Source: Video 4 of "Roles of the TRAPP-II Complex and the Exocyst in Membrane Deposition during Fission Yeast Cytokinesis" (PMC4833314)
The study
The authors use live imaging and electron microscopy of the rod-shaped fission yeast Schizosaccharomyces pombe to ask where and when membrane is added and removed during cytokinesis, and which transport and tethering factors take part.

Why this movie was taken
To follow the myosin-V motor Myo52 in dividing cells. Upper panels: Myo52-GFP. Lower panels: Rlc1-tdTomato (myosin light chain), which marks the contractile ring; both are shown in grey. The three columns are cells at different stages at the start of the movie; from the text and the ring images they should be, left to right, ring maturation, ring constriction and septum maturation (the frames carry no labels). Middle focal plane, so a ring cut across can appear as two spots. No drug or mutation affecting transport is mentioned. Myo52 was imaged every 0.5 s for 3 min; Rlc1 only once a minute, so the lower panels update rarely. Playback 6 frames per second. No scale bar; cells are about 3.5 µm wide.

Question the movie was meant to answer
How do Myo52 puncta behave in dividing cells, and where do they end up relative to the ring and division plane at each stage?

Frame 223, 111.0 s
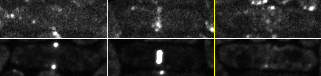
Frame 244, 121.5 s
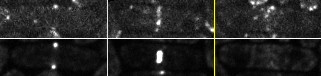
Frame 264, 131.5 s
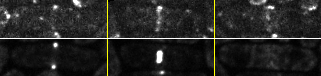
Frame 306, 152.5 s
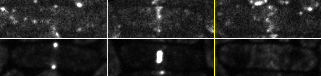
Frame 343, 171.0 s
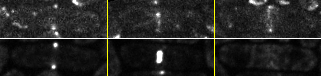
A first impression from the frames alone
Inward Myo52 runs repeatedly stop short of the division plane, at about the same distance. Frames and notes: five approaches stall at a similar distance. Left cell: about 0.7 µm from one ring edge at 110 to 111 s, and an irregular patch about 0.8 µm inside the other edge at 167 to 168 s. Middle cell: about 0.8 µm at 109 s, and within about 1 µm at 144 s and 150.5 s. Only the first is well followed into docking. A common halt distance is not predicted by a motor simply walking to the ring. Inference: cables may end or change direction there, motors may transfer to ring-linked actin, or vesicles may be held in a tethering zone before contact. Alternatives are a small hand-picked sample, loss of focus near the plane, and blending with signal already at the plane.

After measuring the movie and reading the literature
No shared stopping distance shown; two spots paused
Of five motor spots said to stop at the same distance from the division plane in dividing yeast, only two clearly paused, and nothing measured shows that spots pause more near the plane than elsewhere, although the data are too few to rule out a modest effect.

In dividing fission yeast, the motor Myo52 carries vesicles to the division site. The first reader saw five inward runs stall about 0.7-1 µm short of it and proposed cable ends or a tethering zone.

Two limits come first. The tests a mechanism needs (a cable marker, tether mutants, z-stacks) cannot be run on this movie. And my own first explanation, that the shared distance is mostly a detection limit, did not survive a more realistic check.

Two of five events are sustained. In the left cell a spot comes to 0.66 µm from the ring, wanders between 0.65 and 1.37 µm for about 7 s, then docks as the ring spot brightens. In the middle cell a spot sits at 0.73-0.89 µm for about 3 s. Two more are fast runs seen for a single frame at 0.88 and 0.91 µm before they blend into the bright band or are followed by a fainter spot. The fifth is a diffuse patch touching ring signal.

I added artificial spots that move straight in without pausing. With dim spots and a strict exclusion they vanished at 0.73-0.89 µm. With spots as bright as the real ones and no exclusion, the middle-cell medians were 0.56 µm at 1.15 µm/s and 0.88 µm at 2.30 µm/s, but the spread was wide and only 20-23% fell at 0.66-0.95 µm. Blending can therefore account for the two single-frame sightings but does not predict a tight common distance. Beside the dim left ring such spots are detected almost throughout, so the 7 s hesitation is real.

Is pausing commoner near the plane? Not measurably: 17 of 22 near steps were slow against 172 of 239 further out in the middle cell, and 28 of 39 against 213 of 296 in the right cell. The intervals (-0.26 to 0.23, and -0.18 to 0.13) still allow a modest excess. Two left-cell runs reach the ring with no visible halt. Movies S2 and S8 lacked the sensitivity to help.

The paper says Myo52 docks evenly along the plane, and its plots for Syb1, Trs120 and Ypt3 lie mostly within 0.5 µm. S3 Fig, with the Myo52 plots, could not be opened. The nearest known dwell, 5 s tethering in budding yeast, is at the membrane.

I conclude that a common halt distance is not established: two genuine hesitations were grouped with two last sightings and one unresolved patch. Ordinary pausing or detachment and recapture would explain the hesitations, but that is inference. Cause, and any generality beyond two spots in two cells, are untested.

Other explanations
(a) Vesicles held in a tethering zone before contact (about 7%). For: event 1 ends in docking with the ring spot brightening. Against: it moves over 0.65-1.37 µm, far beyond a molecular tether's reach (established knowledge). Test needed: tether markers or mutants; cannot be run here.
(b) Cable ends or direction changes near the ring (about 13%). For: event 1 approaches, backs off, then docks; event 4 may back off. Against: no measured excess of slow steps near the plane; weak power. Test needed: actin-cable marker; cannot be run.
(c) Detachment, local random motion and recapture (compatible with the main reading). Fits event 1 and the random-walk route cited by the paper; not tested.
(d) Leaving the single focal plane (remaining share). Cannot be separated from a halt without a z-stack; may explain event 4.
(e) Identity swap in event 1 through the weak frames at 112-112.5 s; not excluded.
(f) Pure detection limit for all five: rejected, since it covers at most events 3 and 4 and not the dwells.

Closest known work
Nearest opened: PMC4833314 (source; keyword passages and five figures). Same: Myo52, Syb1, Trs120 and Ypt3 puncta tracked into the division site, with dwell at the plane. Differs: no hesitation 0.7-1.4 µm away described.
PMC9671497 (opened by keyword): budding-yeast vesicles tether about 5 s before fusion. Same: a pause of seconds before completion. Differs: at the membrane, and another yeast.
PMC3386988 (opened by keyword): exocyst puncta moved by Myo52 at about 1.2 µm/s, or random walk and capture. Differs: cell tips.
PMC12132233 (opened by keyword): Trs120 accumulates outside the division site in rga7 and rng10 mutants but not in wild type. Differs: a mutant effect, another marker.
PMC12574955 (published version of the last), PMC12578440: search listings only, not opened.
Left as new: one 7 s excursion before docking (1 event, 1 cell) and one 3 s dwell (1 event, 1 cell); no general claim.

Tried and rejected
Detection limit as the main explanation: rejected after realistic injection; kept only for events 3 and 4. At 40 grey levels half the middle-cell runs or so (20 and 31 of 60) were never detected, so dim spots cannot be judged at all. Occupancy peak: none in the middle cell, mildly raised in the right cell. Automatic inward runs: too few reached the plane for an end-distance distribution. S2/S8 controls: insensitive, settle nothing. Left-cell slow-step statistics: not attempted, because a bright neighbour touches the lower ring. Right-cell slow steps come from a cell outside the reader's claim and serve only as a second check.

